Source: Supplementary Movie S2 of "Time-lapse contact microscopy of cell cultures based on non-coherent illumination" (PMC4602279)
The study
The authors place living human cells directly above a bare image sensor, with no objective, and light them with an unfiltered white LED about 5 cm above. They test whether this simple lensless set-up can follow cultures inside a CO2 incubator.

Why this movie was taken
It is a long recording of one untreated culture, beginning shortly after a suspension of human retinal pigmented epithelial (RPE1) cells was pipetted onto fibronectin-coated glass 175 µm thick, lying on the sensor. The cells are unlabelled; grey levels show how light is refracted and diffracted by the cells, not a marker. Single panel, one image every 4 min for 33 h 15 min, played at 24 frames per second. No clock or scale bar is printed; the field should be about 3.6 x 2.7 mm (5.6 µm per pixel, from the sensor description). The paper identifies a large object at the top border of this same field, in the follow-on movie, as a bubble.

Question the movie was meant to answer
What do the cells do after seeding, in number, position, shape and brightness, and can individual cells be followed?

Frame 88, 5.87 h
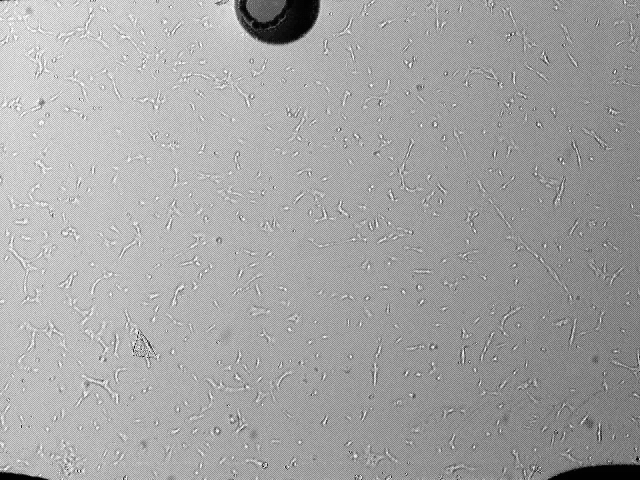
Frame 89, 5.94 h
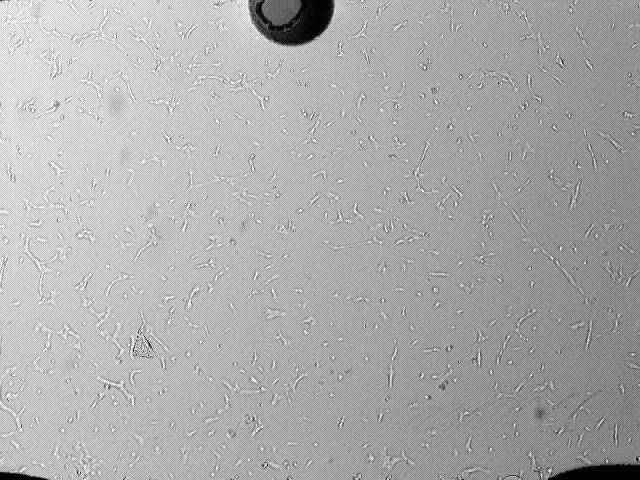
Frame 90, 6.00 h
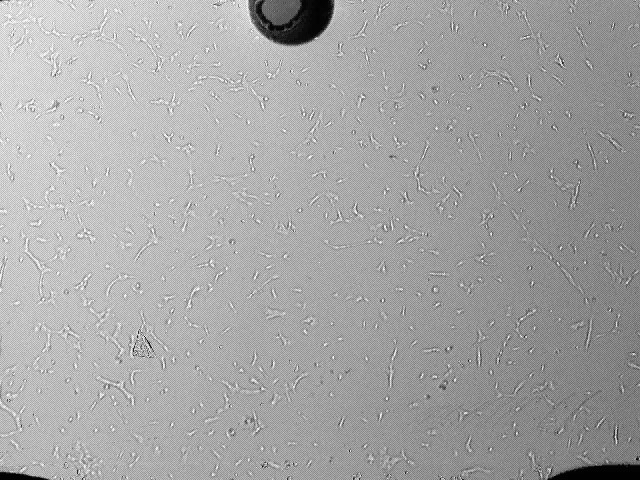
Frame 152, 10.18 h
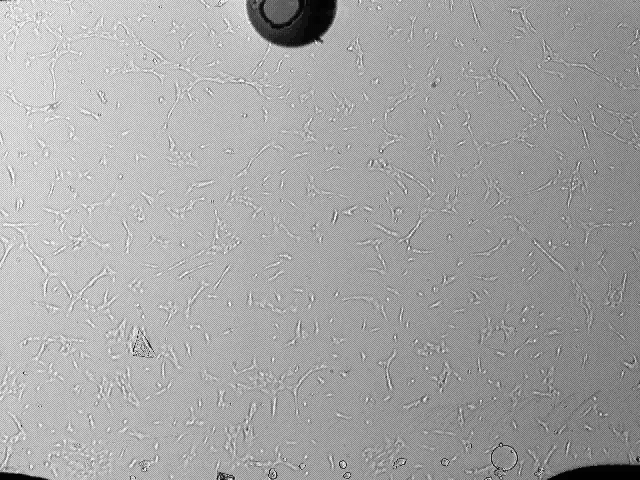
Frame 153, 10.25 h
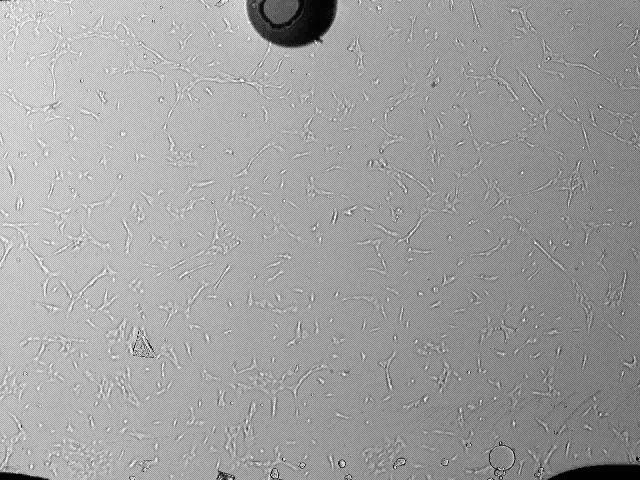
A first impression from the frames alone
RPE1 cells build a transient strand-and-loop network on stiff, fibronectin-coated glass before forming a sheet. Seen: scattered cells join into end-to-end strands by about 4-10 h. These become branched loops around rounded empty areas by about 14-18 h, then broad meshes and finally a nearly continuous sheet at the lower left. Established knowledge: cord-like networks are best known from endothelial or mesenchymal cells on soft, deformable gels, where cells pull on each other through the matrix. Glass barely deforms, so that route should be weak here. Inference: end-to-end cell contacts under tension, tracks of remodelled fibronectin, or contact guidance could produce the pattern. The background does not mention a network phase.

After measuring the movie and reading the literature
Cells on glass line up into open strands
In one culture of human retinal pigment cells on coated glass, cells joined end to end into open, branching strands more than chance placement gives from about 8 to 22 hours after seeding, but closed loops were no commoner than chance and the bare areas can be explained by sister cells staying close.

Not shown first: there is one culture and no independent repeat, no cell was tracked, and no marker or treatment tests a cause. What follows is pattern and timing.

Cells are short and scattered at 3.8 h, joined in files by 8 h and arranged in branches and open arcs at 14-18 h. I compared the segmented pieces with the same pieces placed and turned at random. Long pieces exceeded chance in 15 of 15 comparisons at 8-22 h, across three thresholds, most strongly near 10 h (0.220 against 0.084), and not at 29-33 h. One of three thresholds gave a small excess already near 3 h, and moving whole joined components leaves only 1.3-1.5 times excess.

The strongest rival is sister cells staying together. A model placing all added pieces beside earlier ones matched the bare areas, so these say nothing special. It matched strand length at 17.6 h too, but fell clearly short at 10.2, 14.3 and 21.9 h: 3 of 5 times. It also gave too few end-to-end pairs at 5 of 5. Sisters lining up along the mother's axis were not modelled. Pairs aligned end to end exceeded random at 12 of 12 times, but also before and after the strand phase, so they cannot alone explain its timing. A general vertical bias does not explain them: keeping orientations gave about 0.11 against about 0.20.

The first reader's loops are not confirmed. Closed meshes exceeded chance in 6 of 30 comparisons and fell below in 20, while planted rings were detected. A second count gave a small late excess at 22-29 h. 'Transient' fits the strands; bare areas turn over in hours but stay unevenly filled to the end.

The trail test is undecided: forward exceeded reversed in 4 of 9 comparisons. S1 and S3 are not clean controls, since each scores above random in some frame.

The source shows the pattern in Fig. 1b,c, where phase contrast shows apparently bare gaps in another field, and in Fig. 6a, without naming it. Its legend puts one 1.1 mm alignment down to possibly uneven fibronectin; in the pixels that file lengthens over hours. Figs 5 and S8 show only settling.

Models produce strands from elongated shape and contact alone, so stiff glass is no paradox. The best reading, an inference, is that spindle-shaped cells align on contact into open, shifting strands that proliferation fills in. It is ordinary culture behaviour measured once.

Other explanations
As main cause of the strands (with the 60% above, these add to 100%):
Sister cells staying together, about 20%. For: explains the empty-area excess and the 17.6 h strand length; my piece count already rises from 653 at 5.8 h to 760 at 10.2 h, although the paper puts the lag at until about 9 h; Fig. 7 shows daughters in a cluster. Against: too few long pieces at 10.2 and 14.3 h and too few end-to-end pairs. The model placed sisters at random angles; sisters that separate along the long axis of the mother were not tested and could narrow the gap.
Uneven fibronectin or clumped landing, about 10%. For: authors suggest it for one 1.1 mm alignment; excess empty area at 0.6 h; occupied sites are still 1.7 times chance after 6 h from 8 h. Against: empty areas turn over. That alignment is short at 0.9 h and lengthens over 2-8 h, which does not exclude a stripe.
Cell trails or remodelled fibronectin, about 10%. Forward re-entry of visited ground exceeds the time-reversed value in 4 of 9 comparisons (none of 3 at 7-13 h; 2 of 3 in each later window), with rising density as confound. Undecided.
Separate questions: chance overlap is rejected for strands at 8-22 h but not for closed loops, nor for strands at 29-33 h. Thin lamellae filling the gaps unlikely (phase contrast of a different RPE1 field shows bare gaps), but no membrane label. Optical artefact unlikely since Fig. 1b and c match.

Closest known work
Nearest opened: PMC4602279 (source): same cells and pattern pictured, one alignment noted; what is left as new is only a count against chance and its timing in this one culture.
PMC10667370 (opened, passages): model where elongated particles align into networks by two-body attraction and repulsion, round ones cluster; cites Merks 2006, Palm and Merks 2013, Palachanis 2015. Same: shape plus contact, no gel. Differs: endothelial model, no RPE1 data.
PMC8257581 (opened, passages): MDCK, Caco2 and, more mildly, RPE1 cells move differently on ground with cell footprints. Same cell line; differs: printed tracks, no network.
PMC12524158 (opened, passages): MRC-5 fibroblast cords on Matrigel; differs: soft gel.
PMC2672076 (keyword search inside, no match): endothelial sprouting model.
PMC6834294, PMC10821009 (not opened; search openings only): contractile Matrigel patterning; subconfluent ARPE-19 cells mesenchymal-like.
Remembered lead, not found or verified: Szabo and colleagues, about 2007-2008, linear structures of non-vascular cells on rigid plastic. If as remembered, it is nearest.

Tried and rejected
First two segmentations missed the left field or took in noise. First random comparison dropped pieces and inflated area, discarded. Empty area was dropped as evidence of special ordering after the sister-cell test matched it. Closed loops dropped after 6 of 30 comparisons exceeded chance and planted rings were detected. Trail test undecided. Ten literature searches gave no measured network of RPE1 cells on glass; they match titles and abstracts only.

